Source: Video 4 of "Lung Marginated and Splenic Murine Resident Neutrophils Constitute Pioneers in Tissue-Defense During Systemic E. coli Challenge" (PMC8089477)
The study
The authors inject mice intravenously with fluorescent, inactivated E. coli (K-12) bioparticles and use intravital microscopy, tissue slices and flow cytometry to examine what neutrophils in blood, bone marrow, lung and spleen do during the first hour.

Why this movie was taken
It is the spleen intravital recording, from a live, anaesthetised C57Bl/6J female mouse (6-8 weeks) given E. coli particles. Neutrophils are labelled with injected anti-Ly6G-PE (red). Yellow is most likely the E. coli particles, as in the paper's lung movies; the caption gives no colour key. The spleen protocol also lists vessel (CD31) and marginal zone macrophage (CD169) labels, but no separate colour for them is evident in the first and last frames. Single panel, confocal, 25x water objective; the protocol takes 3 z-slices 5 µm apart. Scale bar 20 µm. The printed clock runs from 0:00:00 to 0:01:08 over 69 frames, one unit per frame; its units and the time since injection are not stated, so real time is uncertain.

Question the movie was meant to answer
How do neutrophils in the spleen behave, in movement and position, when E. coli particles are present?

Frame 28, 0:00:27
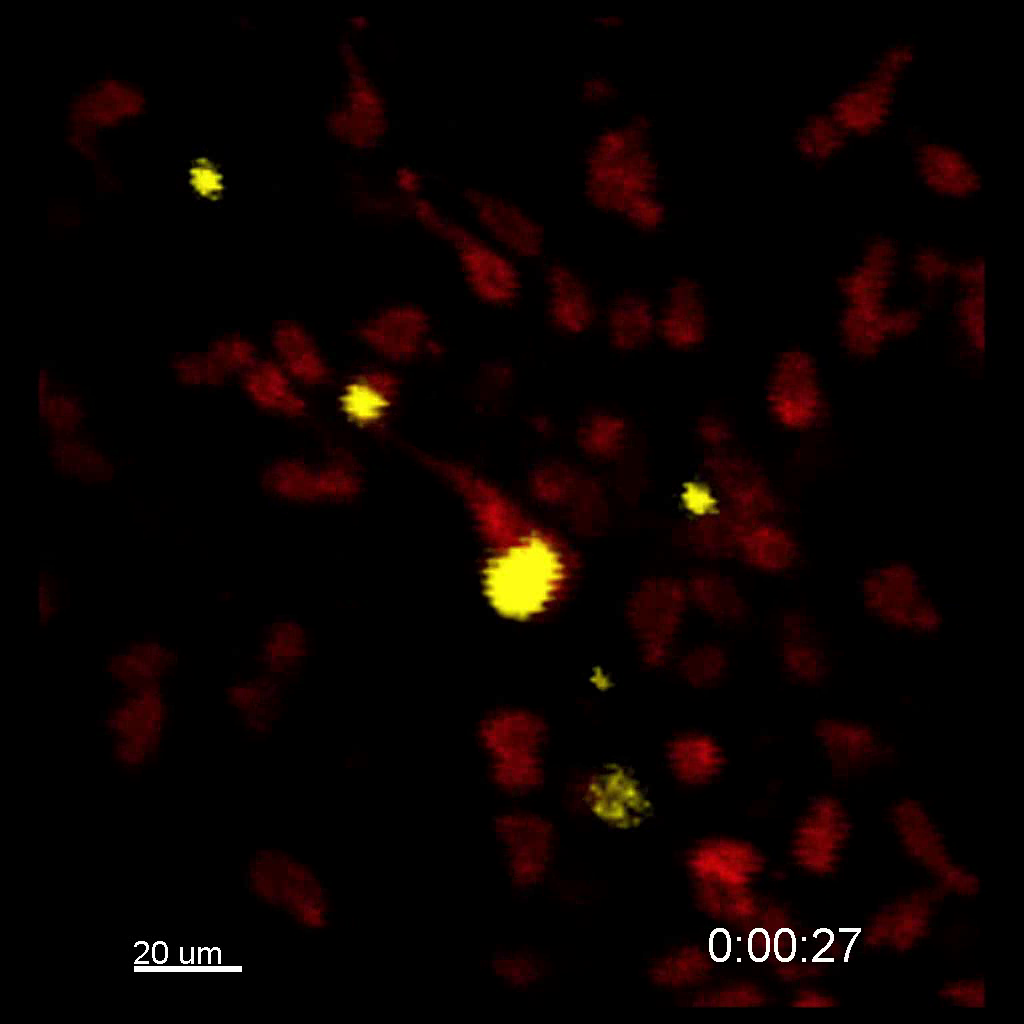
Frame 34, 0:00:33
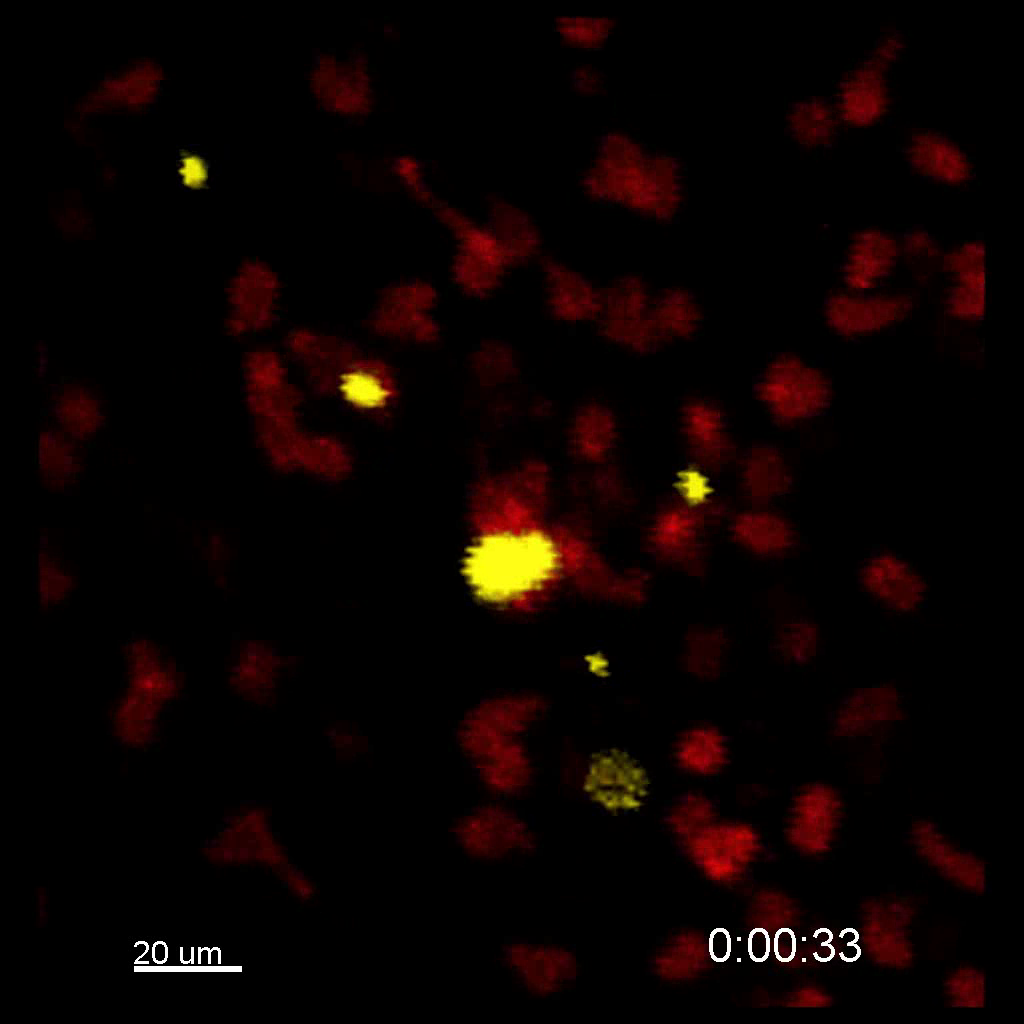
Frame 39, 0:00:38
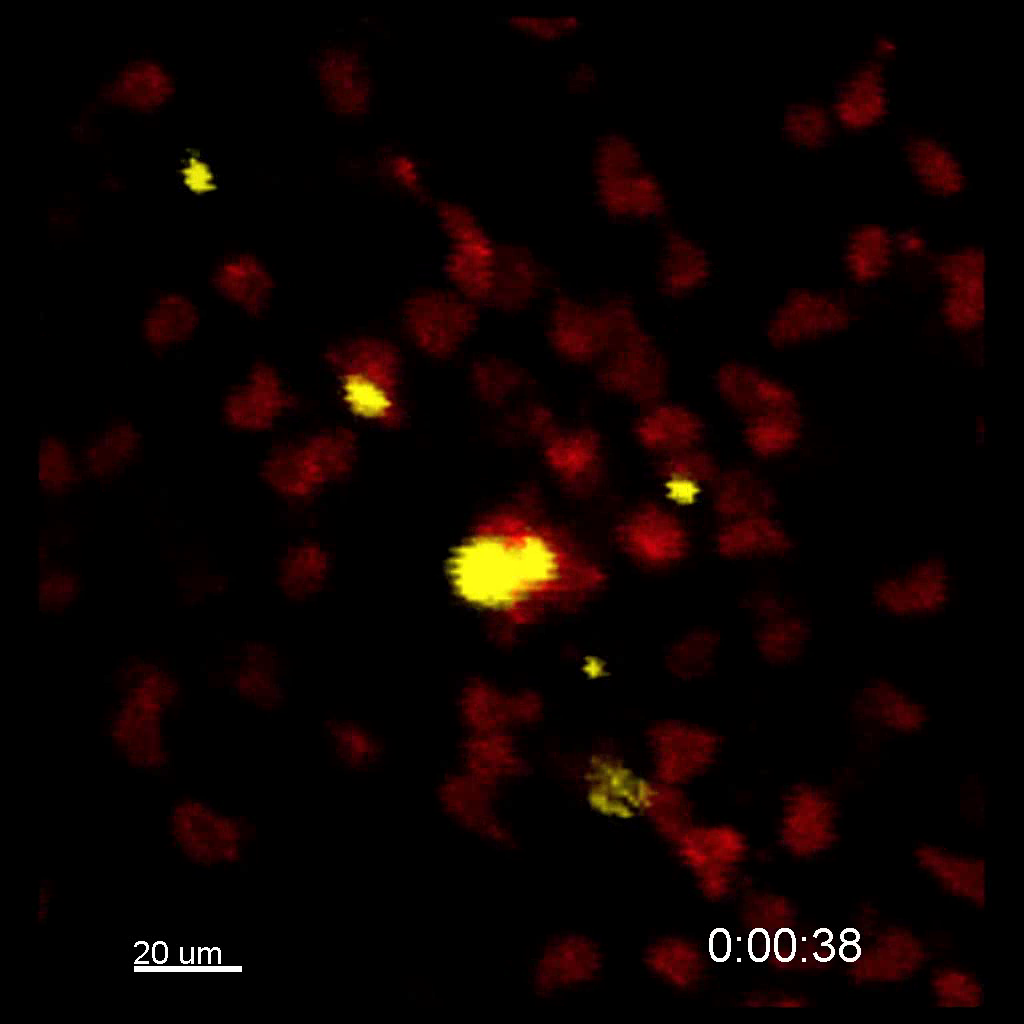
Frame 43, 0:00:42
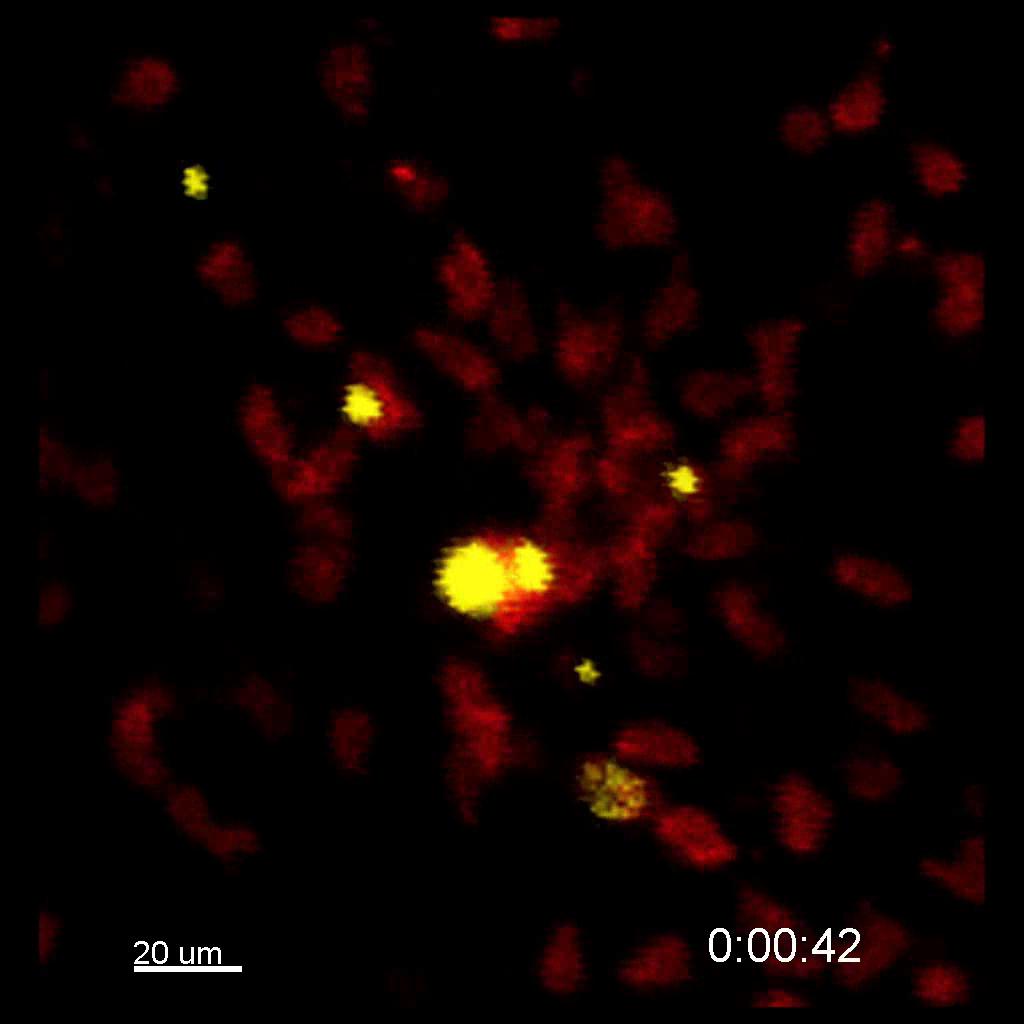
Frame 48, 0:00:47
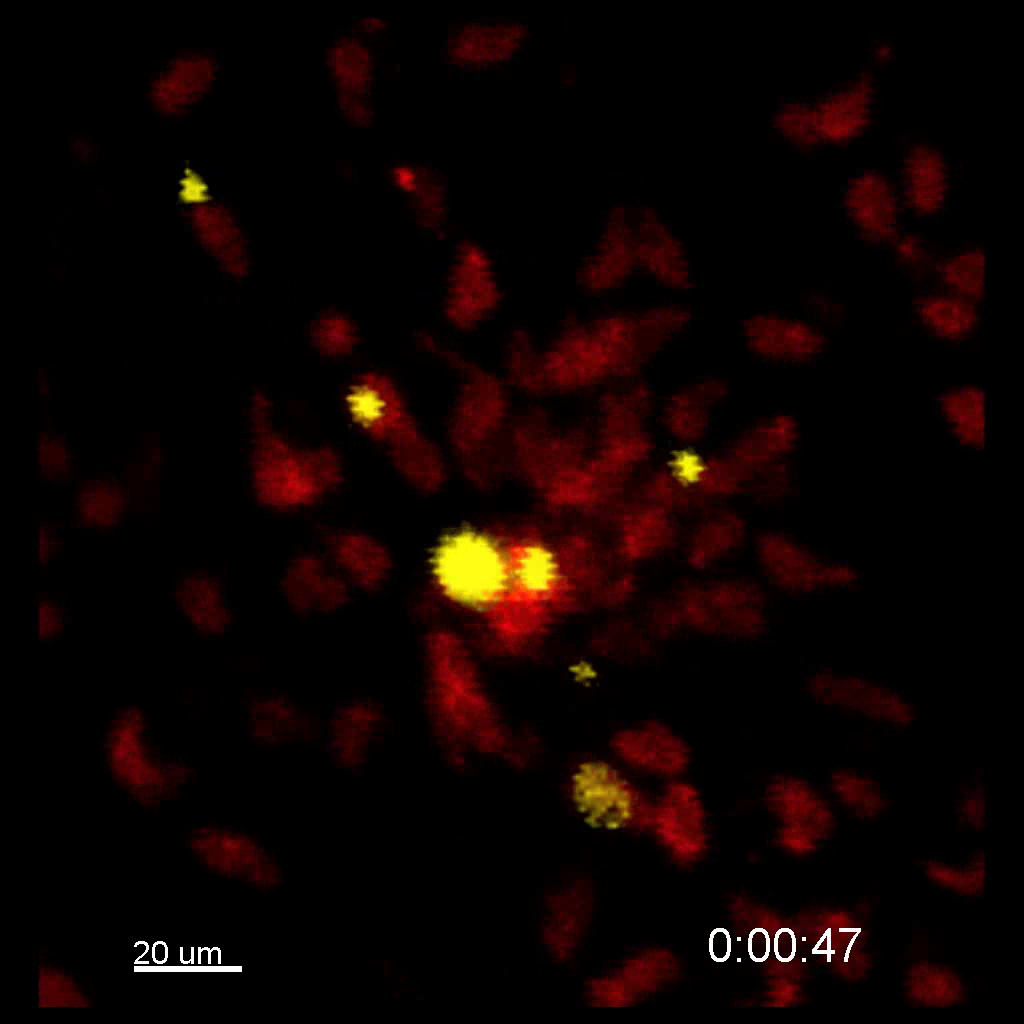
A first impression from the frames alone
Swarm take-off follows the deposit becoming two-lobed, after a long phase of contact without swarming. Seen: up to three neutrophils touch the deposit from about frame 11, and single recruits join up to about frame 37, but the site stays small. Between frames 33 and 43 the deposit widens and shows a second lobe, and Ly6G-labelled area then rises steeply from about frame 40. Established: swarms often begin after a trigger event such as death of an early neutrophil, followed by LTB4 relay. Inference: the second lobe may mark a physical event such as rupture or fragmentation of a loaded host cell, a torn clump, or a second loaded cell. That event, rather than first contact, could release the amplifying signal. The lobe may also simply have turned or risen into view at the same time.

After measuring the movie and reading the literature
Neutrophils approach one bacterial clump in two waves
In one recording of a live mouse spleen, neutrophils moved together towards one clump of E. coli particles twice, with a pause between; the clump's slow change to a two-lobed shape overlaps only the second approach, so it was not needed for the first.

Neutrophils often swarm: a few early cells reach a target, then many converge together. The first reader proposed that here the swarm took off only when the largest E. coli deposit became two-lobed, after long contact without swarming. No cause can be tested in this movie: it holds one deposit, a flat view and no death or attractant marker.

The visible changes are real. The deposit grows from 114 to 192 µm2 between frames 15 and 42; a second lobe emerges, with a notch by frames 28-36 and a measurable neck from frame 40. Ly6G-labelled area 10-20 µm from its edge rises about fourfold between frames 36 and 46.

The claimed order holds only in part. I linked neutrophils between frames, removed common drift and measured velocity towards the deposit. Inward movement was absent at frames 5-13, strong at 14-20 (0.69 µm per frame, 36 tracks), absent at 21-35, and strong at 36-44 (0.75, 51 tracks). None of 2000 track rotations matched either wave. Both survive four of four settings and are not shared by the other deposits. So a first convergence of similar speed happened while the deposit was one smooth body.

That first wave was different. Cells within 15-30 µm did not move inward, cells did not pack around the deposit, movement was as strong at 60-80 µm, and the deposit is only at the 93rd percentile of possible centres. A wider activation is possible.

For the second wave, widening steepens at frames 25-29, field-wide inward movement begins at frame 36 (95% range 34-38), and the neck appears at frame 40. Nearby cells were already moving in at frames 29-35. The lobe as a contributor to the second wave is therefore unlikely but not excluded, and a lobe turning or rising into view cannot be ruled out (saturation; few slices).

My best account is ordinary swarming in two waves. By eye, a neutrophil meets the deposit at about frame 11 and another at frames 33-34, just before each wave. But the neutrophil present from frame 2 provokes none, and rim cover rises in only one of the two cases. Contact as trigger is inference.

The paper cites the movie for migration and clusters only; Figure 3 has no time course around a deposit. A single inward wave with contact-linked signalling is known from zebrafish wounds, and scouting followed by amplification is established. A second wave at one bacterial deposit in spleen is a modest addition. Two original mouse swarm papers were unavailable.

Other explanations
1. Lobe formation (rupture, fragmentation) triggers the main swarm. For: widening begins 7-11 frames before wave 2, and wave 2 alone builds the cluster. Against: wave 1 has no lobe; change is smooth; neck appears after wave-2 onset. Not excluded for wave 2; about 15%.
2. Lobe rotates or rises into view. For: yellow area rises about 70% (f15-42) in a shallow stack; the long axis turns smoothly (f18-40); the deposit appears between f1 and f2. Against: nothing decisive without z-slices. About 35% as the lobe's cause; compatible with the best explanation.
3. Second loaded cell docking. Against: no separate yellow body of that size seen approaching. About 10%.
4. Drift, tissue contraction or focus makes the inward motion. Against: median motion removed; other deposits do not close in together (f13-21: +4.5, -1.3, +0.4, 0.0, -0.6 µm), inward mean is positive in 6 of 6 sectors in each wave, far-field red fraction 0.05-0.07. About 5-10%.
5. Saturation spread. It could enlarge the area but not make a separating lobe; the small deposits D2 and D3 do not grow.
6. Wave 1 is wider activation or aims at another centre. For: 93rd percentile, strong at 60-80 µm, no packing near the deposit. About 25%.

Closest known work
Nearest opened: PMC7372224 (passages): zebrafish wounds; radial speed shows a marked wave of synchronous inward motion peaking 15 min after wounding; calcium alarm tied to LTB4 synthesis follows contact with necrotic tissue or active neutrophils. Same: radial-speed wave, contact-linked signalling. Differs: wound, fish, one wave in the passages read. Left as new: a second wave at one bacterial deposit in mouse spleen, in one recording.
PMC8089477 (opened): same movie; migration and clusters, no timing or waves.
PMC8298094 (passages): swarm round a pioneer neutrophil; scouting then amplification; pioneers exclude propidium iodide before onset. This scouting/amplification sequence could describe our two waves. Differs: tissue injury, fish.
PMC7683517 (passages): review; three phases; transient and persistent lymph-node swarms.
PMC9576560, PMC8764451 (abstract openings only): swarming to targets larger than one neutrophil; bacteria boost LTB4 synthesis.
PMC3879961, PMC2569002 (tried, unavailable): repeated waves there not excluded.

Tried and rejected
Lobe as general start signal: wave 1 lacks it; as trigger of wave 2 only, not excluded. Abrupt rupture: not seen, growth is smooth. Drift and contraction: unlikely. Other convergence centres in wave 2: deposit at 99th percentile. Outward-travelling start by distance: no clean order; wave 2 weak beyond 60 µm, wave 1 strong there. Rim cover as proof of contact at f11: fails, 0.41-0.46 throughout f10-16. Shape after f62 not used because the separated lobe drops out of the mask. Real frame interval not given in Methods.

